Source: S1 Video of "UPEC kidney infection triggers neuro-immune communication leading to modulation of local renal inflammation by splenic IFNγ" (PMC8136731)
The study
The authors study the first hours of kidney infection by uropathogenic Escherichia coli (UPEC), using infected rat kidneys and cultured cells, and test what the bacterial toxin α-hemolysin (HlyA) does.

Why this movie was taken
It shows human renal epithelial cells (line A498) grown in a microfluidic channel under steady flow of medium (75 µl/min in the method), meant to imitate a renal tubule. The cells were infected with LT002, a mutant of UPEC strain CFT073 that lacks HlyA; a companion movie shows cells infected with the HlyA-producing parent strain. Bacteria were injected into the channel at time 0. Single panel, greyscale transmitted light (the paper calls it bright field); no fluorescent marker, and LT002 carries no GFP. Recorded at 5 h of infection at 10 frames per second and played at the same speed, so it is real time: 67 frames, clock 05:00:00 to 05:00:06 (hh:mm:ss). Arrow at top right: flow direction (left to right). Scale bar 100 µm.

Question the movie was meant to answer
What is the condition of the epithelial cells, in shape and attachment, and what bacteria are visible, after 5 h with a strain lacking HlyA?

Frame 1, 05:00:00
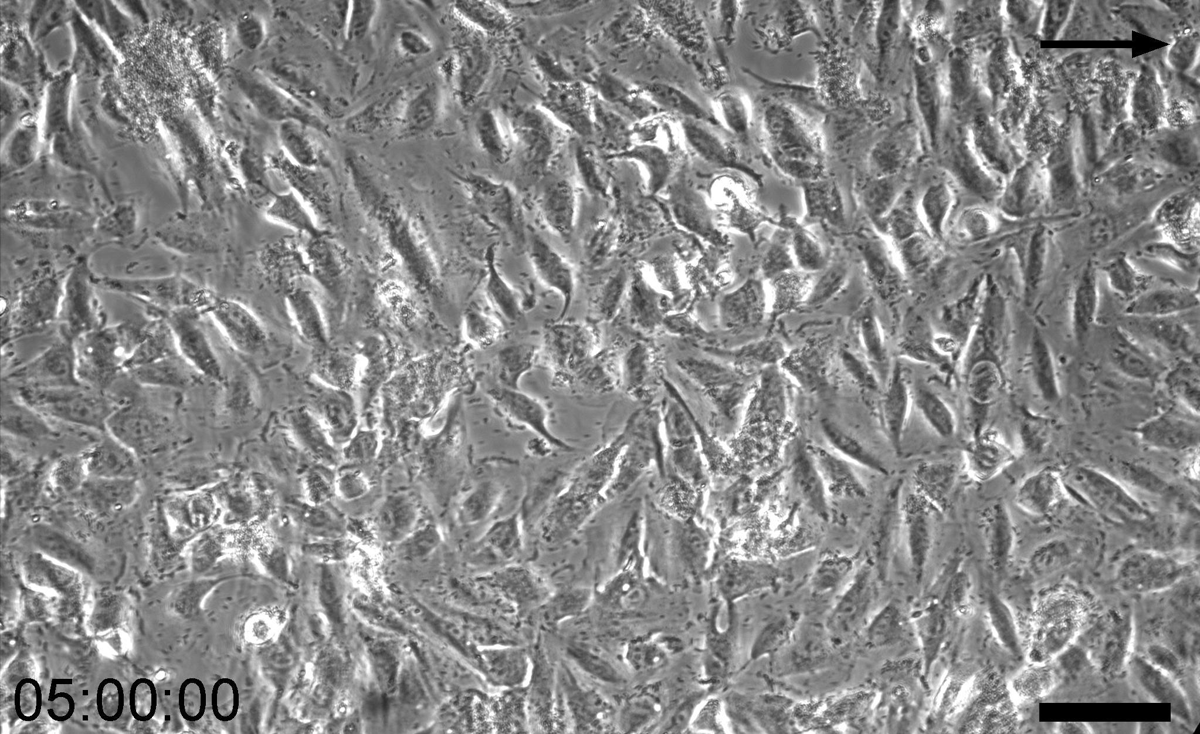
A498 cells are renal epithelial cells that stand in here for a tubule lining: they hold to the channel floor by integrin adhesions, spread by their actin cytoskeleton, and feel the shear of flowing medium. Flow also carries away loosely held material, so bacteria that persist must adhere, as UPEC generally do with fimbriae, or sit in slow fluid near the surface. HlyA is known from other work to insert into host membranes as a pore, letting in calcium and, at high doses, lysing cells. LT002 lacks it, so this movie asks what five hours of infection does without the toxin.

The epithelium is still largely attached and spread. Most cells are flat and spindle-shaped or polygonal, with tapered processes and, in many, a discernible nucleus. The layer has gaps, and a few cells are rounded and strongly refractile, so some are detaching, dying or dividing; one frame cannot say which. Short dark rods a few micrometres long, the size of E. coli, are scattered over cells and bare floor, so the mutant has evidently colonised the channel. Dense granular patches over some cells are probably bacterial clusters, perhaps mixed with cell debris. Which rods are anchored and which swim or drift needs the next frames.

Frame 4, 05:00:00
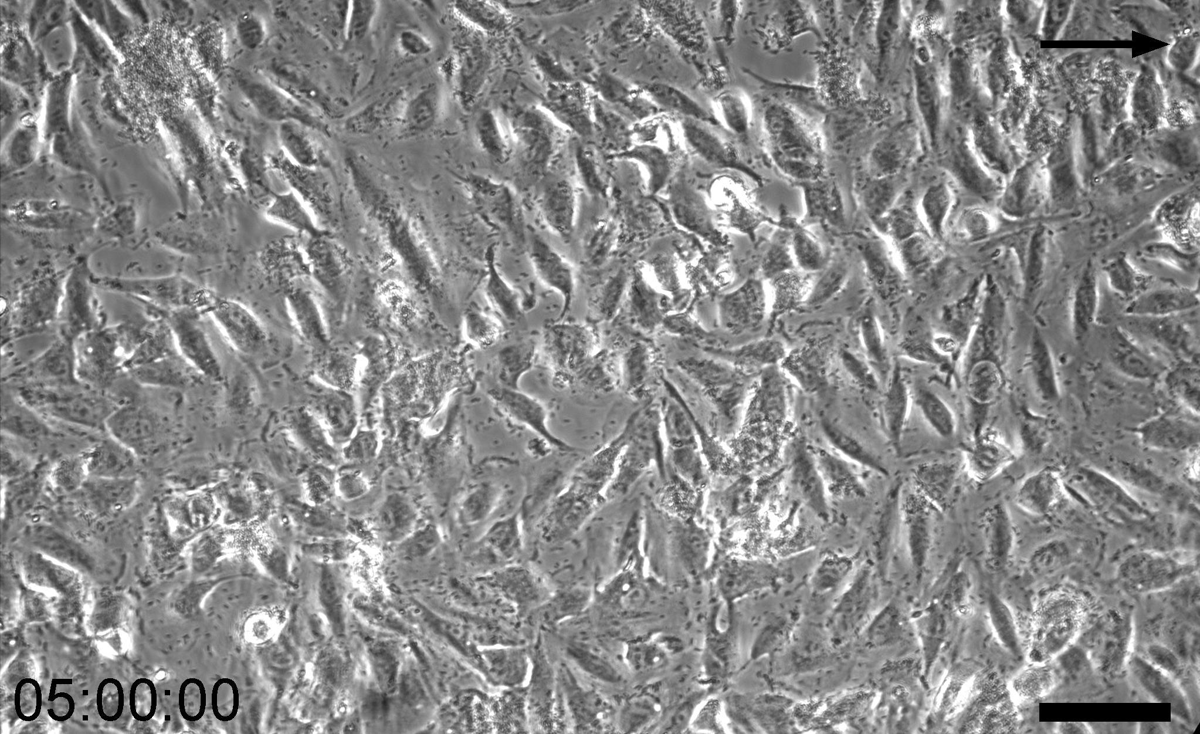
The epithelium holds its place against the flow, while the bacteria separate into an anchored and a carried population. Over about 0.3 s the spindle-shaped and polygonal cells keep their outlines and processes, and the rounded, refractile cells stay tethered. This is too short a time for spreading, rounding or death to show.

Some dark rods, mostly on or against cells, keep their positions, so they are probably held, perhaps by fimbriae; losing HlyA has not prevented attachment. Roughly a thousand others slide downstream across the field, typically 2 to 3 µm from frame to frame, or 20 to 30 µm/s. Swimming E. coli reach similar speeds but would head in all directions, whereas hardly any rod here goes upstream, so the medium is carrying them close to the surface. With the parent strain on A498 cells at this flow rate, other work likewise found bound, slowly rolling and unbound bacteria, the last faster than 30 µm/s (PMC10117878). The granular patches stay in place, which fits adherent clusters but does not separate bacteria from debris.

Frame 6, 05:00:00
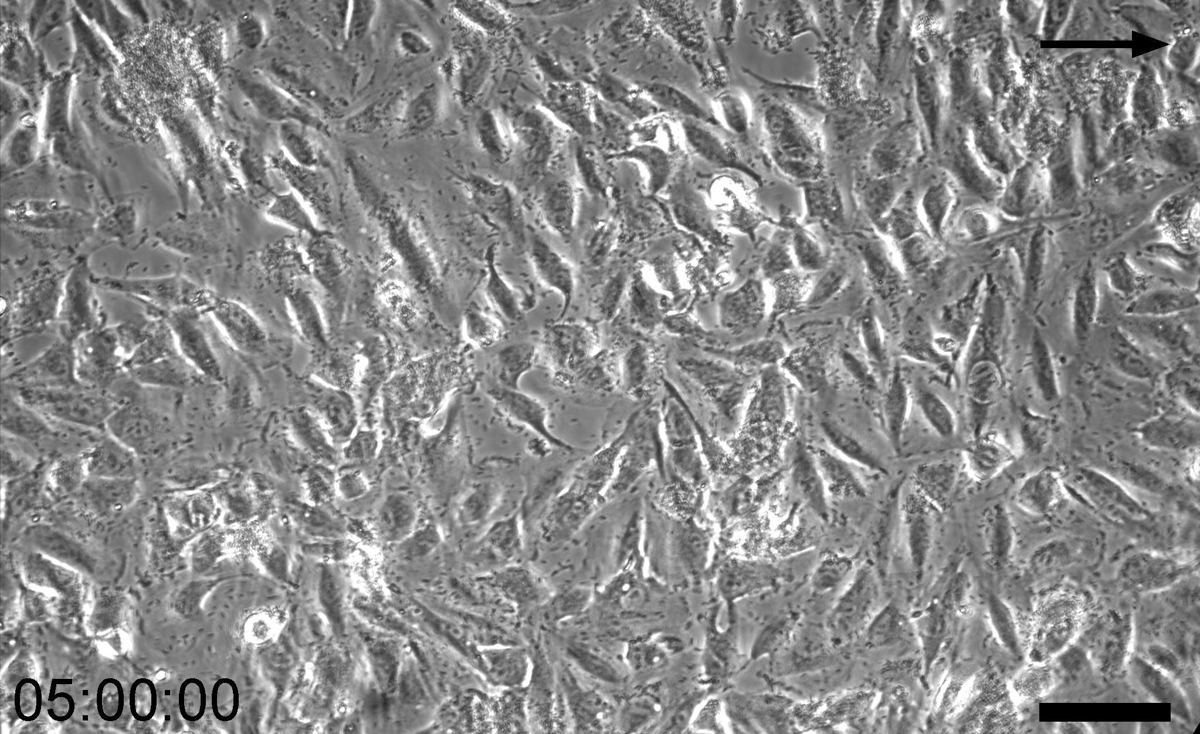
The epithelium does not visibly change over these few tenths of a second: spindle-shaped and polygonal cells keep their outlines and processes under flow, and the rounded, refractile cells stay tethered. Loose bacteria keep sliding downstream past them, which makes the fixed ones stand out.

The anchored load is uneven between neighbouring cells. Some carry a dense granular covering, while cells a few tens of micrometres away bear only scattered rods. The patches stay put as the stream goes by, so whatever they contain is held. If they are mainly bacteria, UPEC have probably multiplied where they first stuck; the parent strain on A498 cells under this flow formed such microcolonies on some cells and left others with few bacteria by 3 to 4 h (PMC10117878). Bacteria could also have gathered on damaged cells or debris, and the frames cannot separate these. Many spread cells still have a dark, textured body and a sharp edge, with no obvious swelling, which argues against widespread lysis but, without a viability dye, does not prove their membranes are intact.

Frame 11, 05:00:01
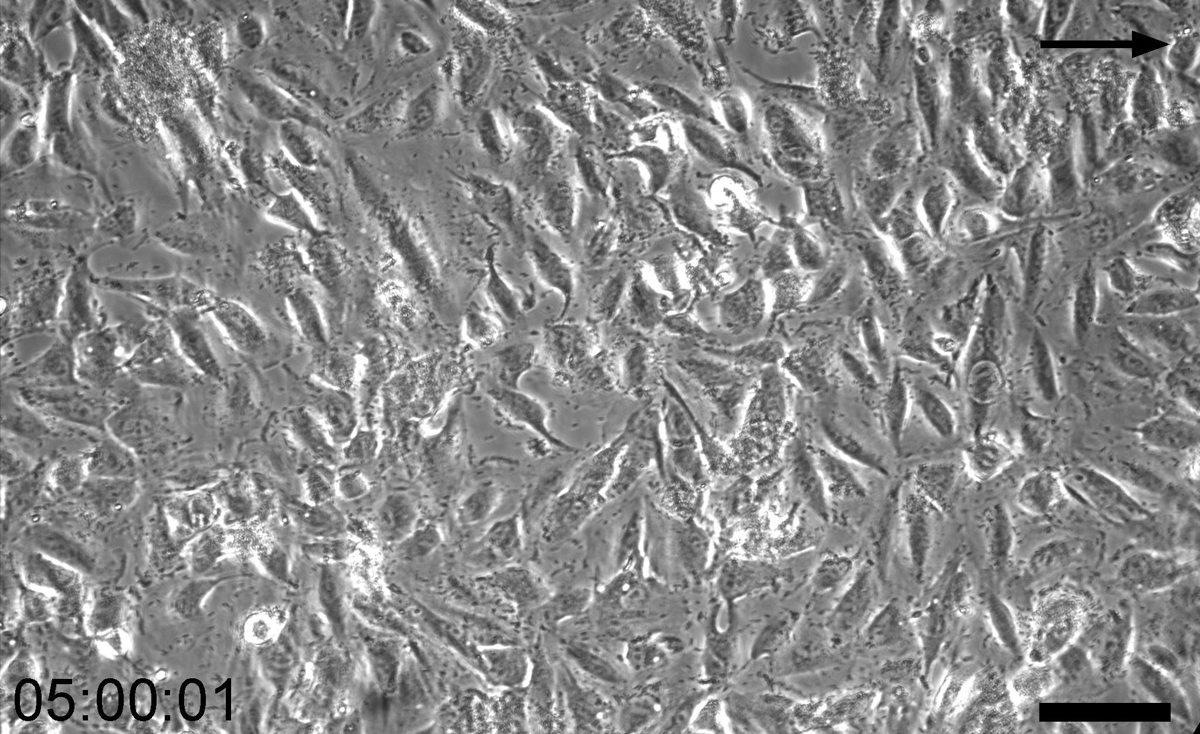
The epithelium does not visibly change over this half second, while loose bacteria travel downstream over it, most by roughly 10 to 20 µm. Spread cells keep their tapered processes and the rounded, refractile cells stay tethered, with no release.

The bacteria that do not move hint at how the load was built. In the open gap most single rods are only passing through; those that stay lie mainly along cell edges, in short rows or in small clumps. One compact clump, next to a spindle-shaped cell at the edge of the gap, holds its place throughout. Such groups are probably daughters of attached bacteria that stayed beside their parent, although this clump could also be a cell fragment. Attached parent-strain UPEC on A498 cells divided about every 20 min under the same flow, usually keeping one daughter and releasing the other (PMC10117878). If LT002 behaves alike, division would feed both the fixed groups and the moving stream. Bacteria caught together from the flow could look the same, and half a second is far too short to see division.

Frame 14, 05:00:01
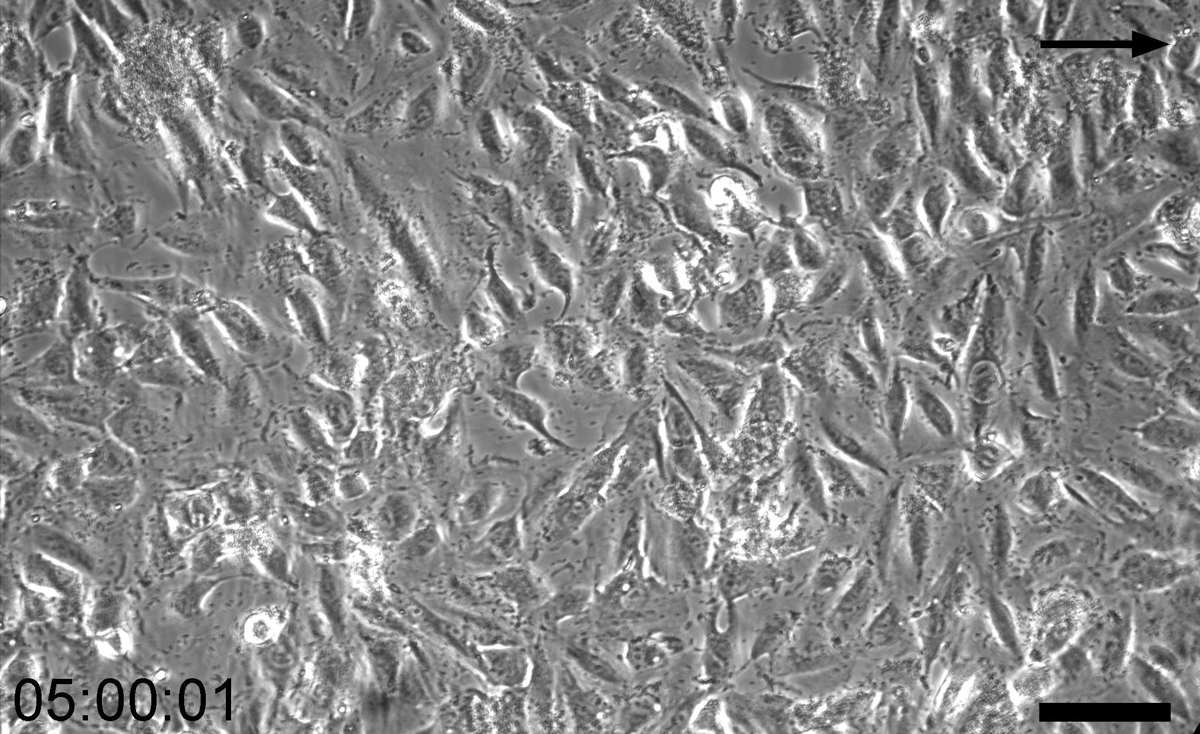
The epithelium holds still over these 0.3 s: cell margins, rounded cells and granular patches keep their places while loose bacteria stream by, so no epithelial cell is seen detaching or lysing.

Some of the attached bacteria may be growing as chains or filaments. Among the short rods, a few dark, curved threads, roughly 15–25 µm long, lie beside spread cells and stay put, although their length gives the flow more to pull on than a single drifting rod offers. They could be daughters still joined end to end, or single UPEC that kept elongating without dividing, as stressed UPEC do in bladder infection. I cannot see septa at this resolution, and a thin cell edge could mimic some of them.

Nearby, a very flat cell with rods over or around it still shows an oval nucleus with dark spots, probably nucleoli. That argues against a shrunken, condensed nucleus there, though not against subtler injury.

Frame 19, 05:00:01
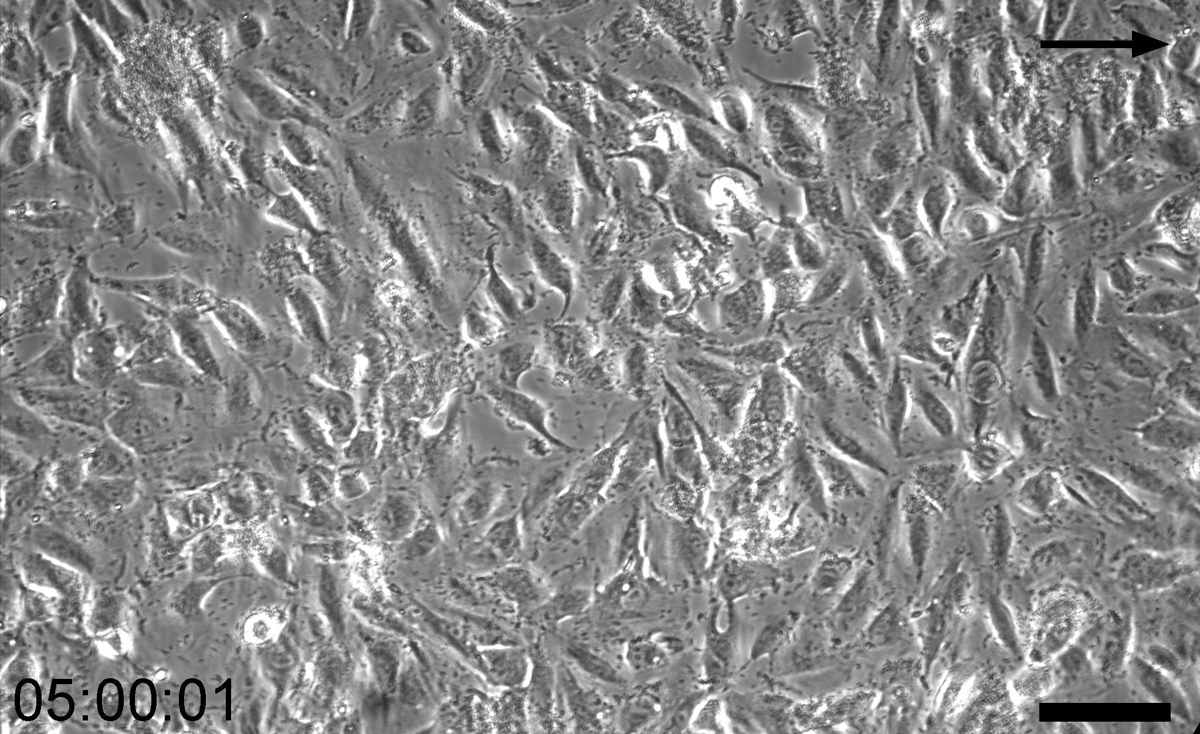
The epithelium stays attached and keeps its shape over this half second, with no cell detaching or being bent downstream by the flow. Many spindle-shaped cells lie obliquely or almost across the flow, and their tapered ends stay fixed, so adhesion is resisting the drag rather than the cells being drawn out along it.

At the gap in the middle of the layer, the spindle-shaped cell still holds on by a thin tail, and parts of the gap's border form smooth, inward-curving arcs. Spread cells commonly make such edges when actomyosin pulls the margin taut between adhesions, so some cells here probably still keep cytoskeletal tension, though a static shape cannot prove it. The gap could predate infection or mark cells already lost.

The gap also separates held from loose LT002. Some two dozen rods travel across it at around 40 µm/s without stopping, while a curved thread on its border, the clump by the tail and a few rods at the cell's edge stay put. Most bacteria visible on this floor are therefore in transit.

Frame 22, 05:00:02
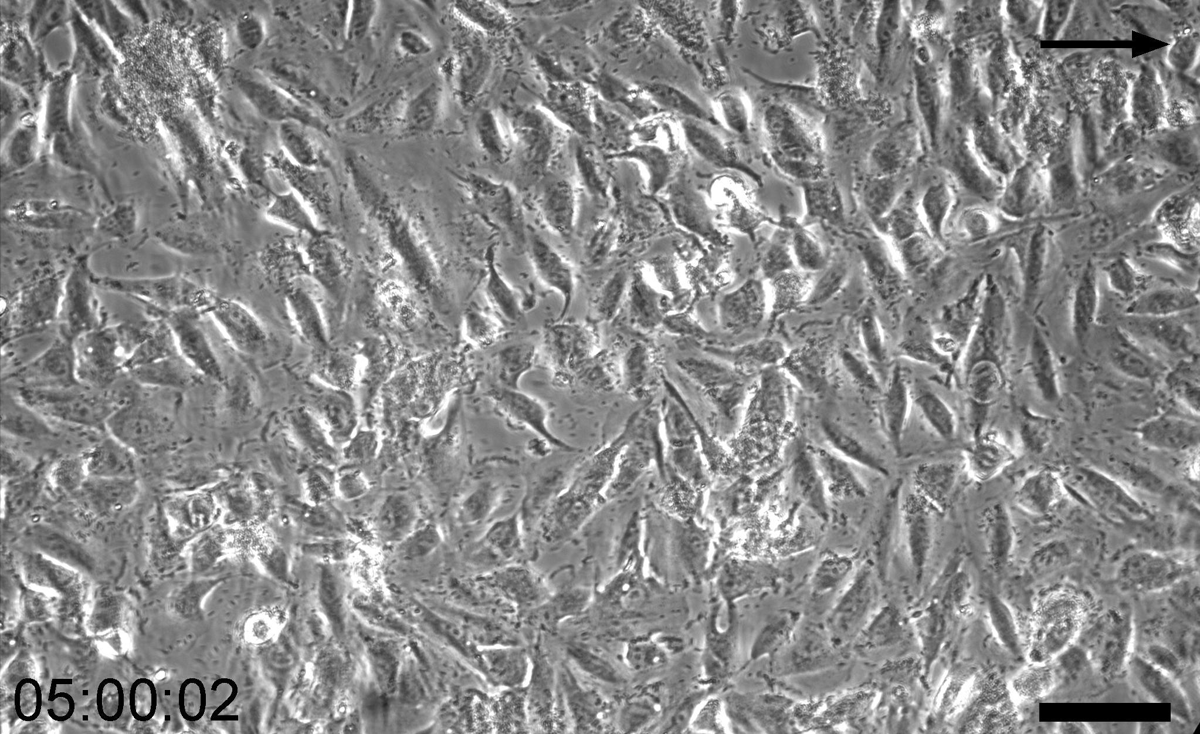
The epithelium again holds still over these 0.3 s, while LT002 passes over it as single rods and as at least one cluster. On the flat cells and floor toward the downstream side, most rods shift by some 10 µm, at about 40 µm/s. They point in various directions rather than all along the flow, as elongated bacteria do when shear near a wall turns them end over end (PMC5082759), so their mixed angles say nothing about fimbrial attachment. A smaller set, mainly against cell edges, stays fixed.

Beneath the compact, bright-rimmed cell in this region, a clump about 10 µm across sails by at roughly 80 µm/s, faster than most single rods, probably because it reaches higher into the flow. It is probably bacteria shed together, though it could carry debris.

One cell nearby carries a dense granular coat with a fringe of fine particles, probably mostly bacteria, while the spindle-shaped cell next to it keeps a sharp outline and tapered end. Heavy local load without HlyA has therefore not visibly rounded that neighbour.

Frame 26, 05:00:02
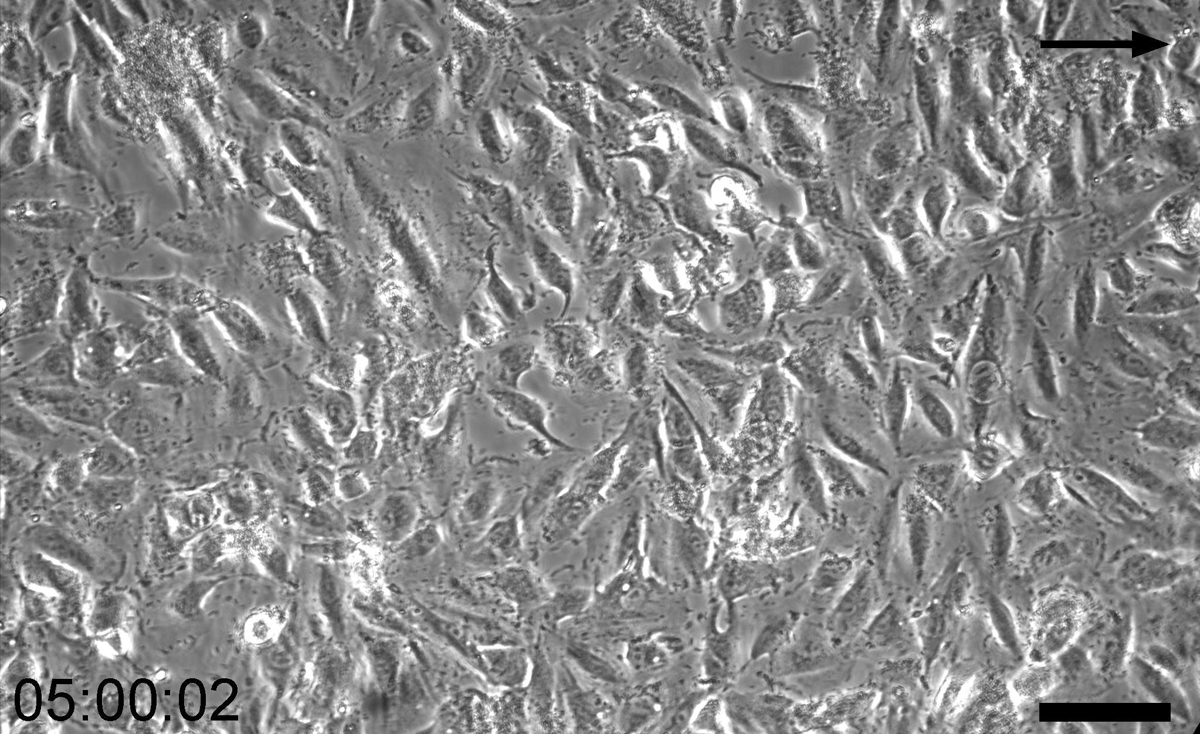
The epithelium shows no clear change over this 0.4 s; no cell rounds or is carried off, and loose bacteria keep streaming between and over the cells.

Cell damage and bacterial load appear focal here. Near the middle of the layer, a dense granular patch adjoins a bright, irregular heap that is probably rounded or dying cells, debris and bacteria piled together. Passing bacteria bend around the heap and few cross it, so it stands up into the flow. It nevertheless keeps its outline, so cell remnants, remaining adhesions or bacterial fimbriae must hold it together. Bacteria just downstream of it travel more slowly than those passing beneath, which suggests a sheltered wake where they may have more time to stick.

Spindle-shaped cells reach right up to this heap and still keep dark bodies, sharp edges and fixed, tapered ends. Whatever injured the cells in the heap has therefore not visibly rounded all their neighbours. LT002 may have harmed the cells it crowded by a route independent of HlyA, or bacteria may have collected on cells already dying; without earlier frames or an uninfected channel, these cannot be told apart.

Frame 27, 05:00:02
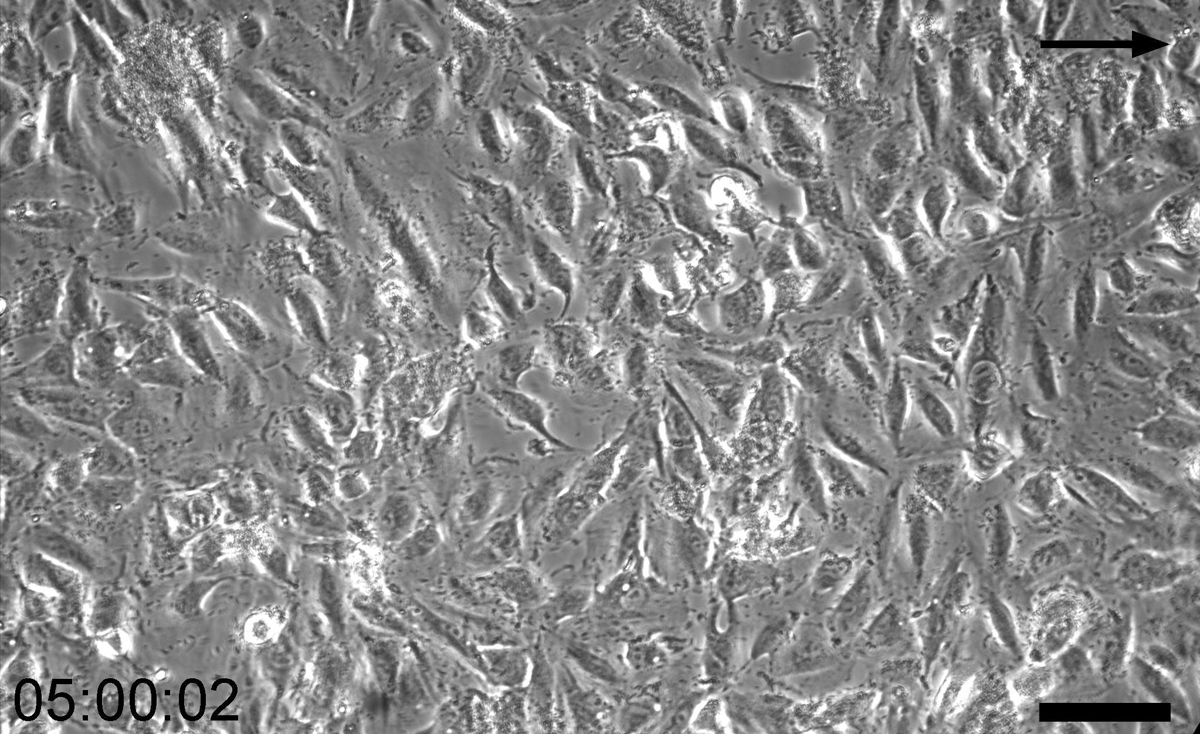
The epithelium shows no clear change over this interval of about a tenth of a second. Cell edges, the bright heap and the granular patches keep their places, while loose rods nearby advance by only a few micrometres.

Downstream of the heap, the tapered ends of several spindle-shaped cells meet at nearly the same spot and stay there. These cells are probably touching, or sharing a patch of floor, so the layer keeps some cell-to-cell organisation despite its gaps. One spindle-shaped cell beside them carries a granular cluster at one end only, while the rest of its body stays dark and sharp-edged. If the grains are LT002, a local cluster has not visibly made the whole cell round up or swell.

Transmitted light cannot show whether such grains lie on the cell or inside it. UPEC can enter epithelial cells, and vesicles in a stressed cell could also look granular, so calling all these patches surface bacteria would go too far.

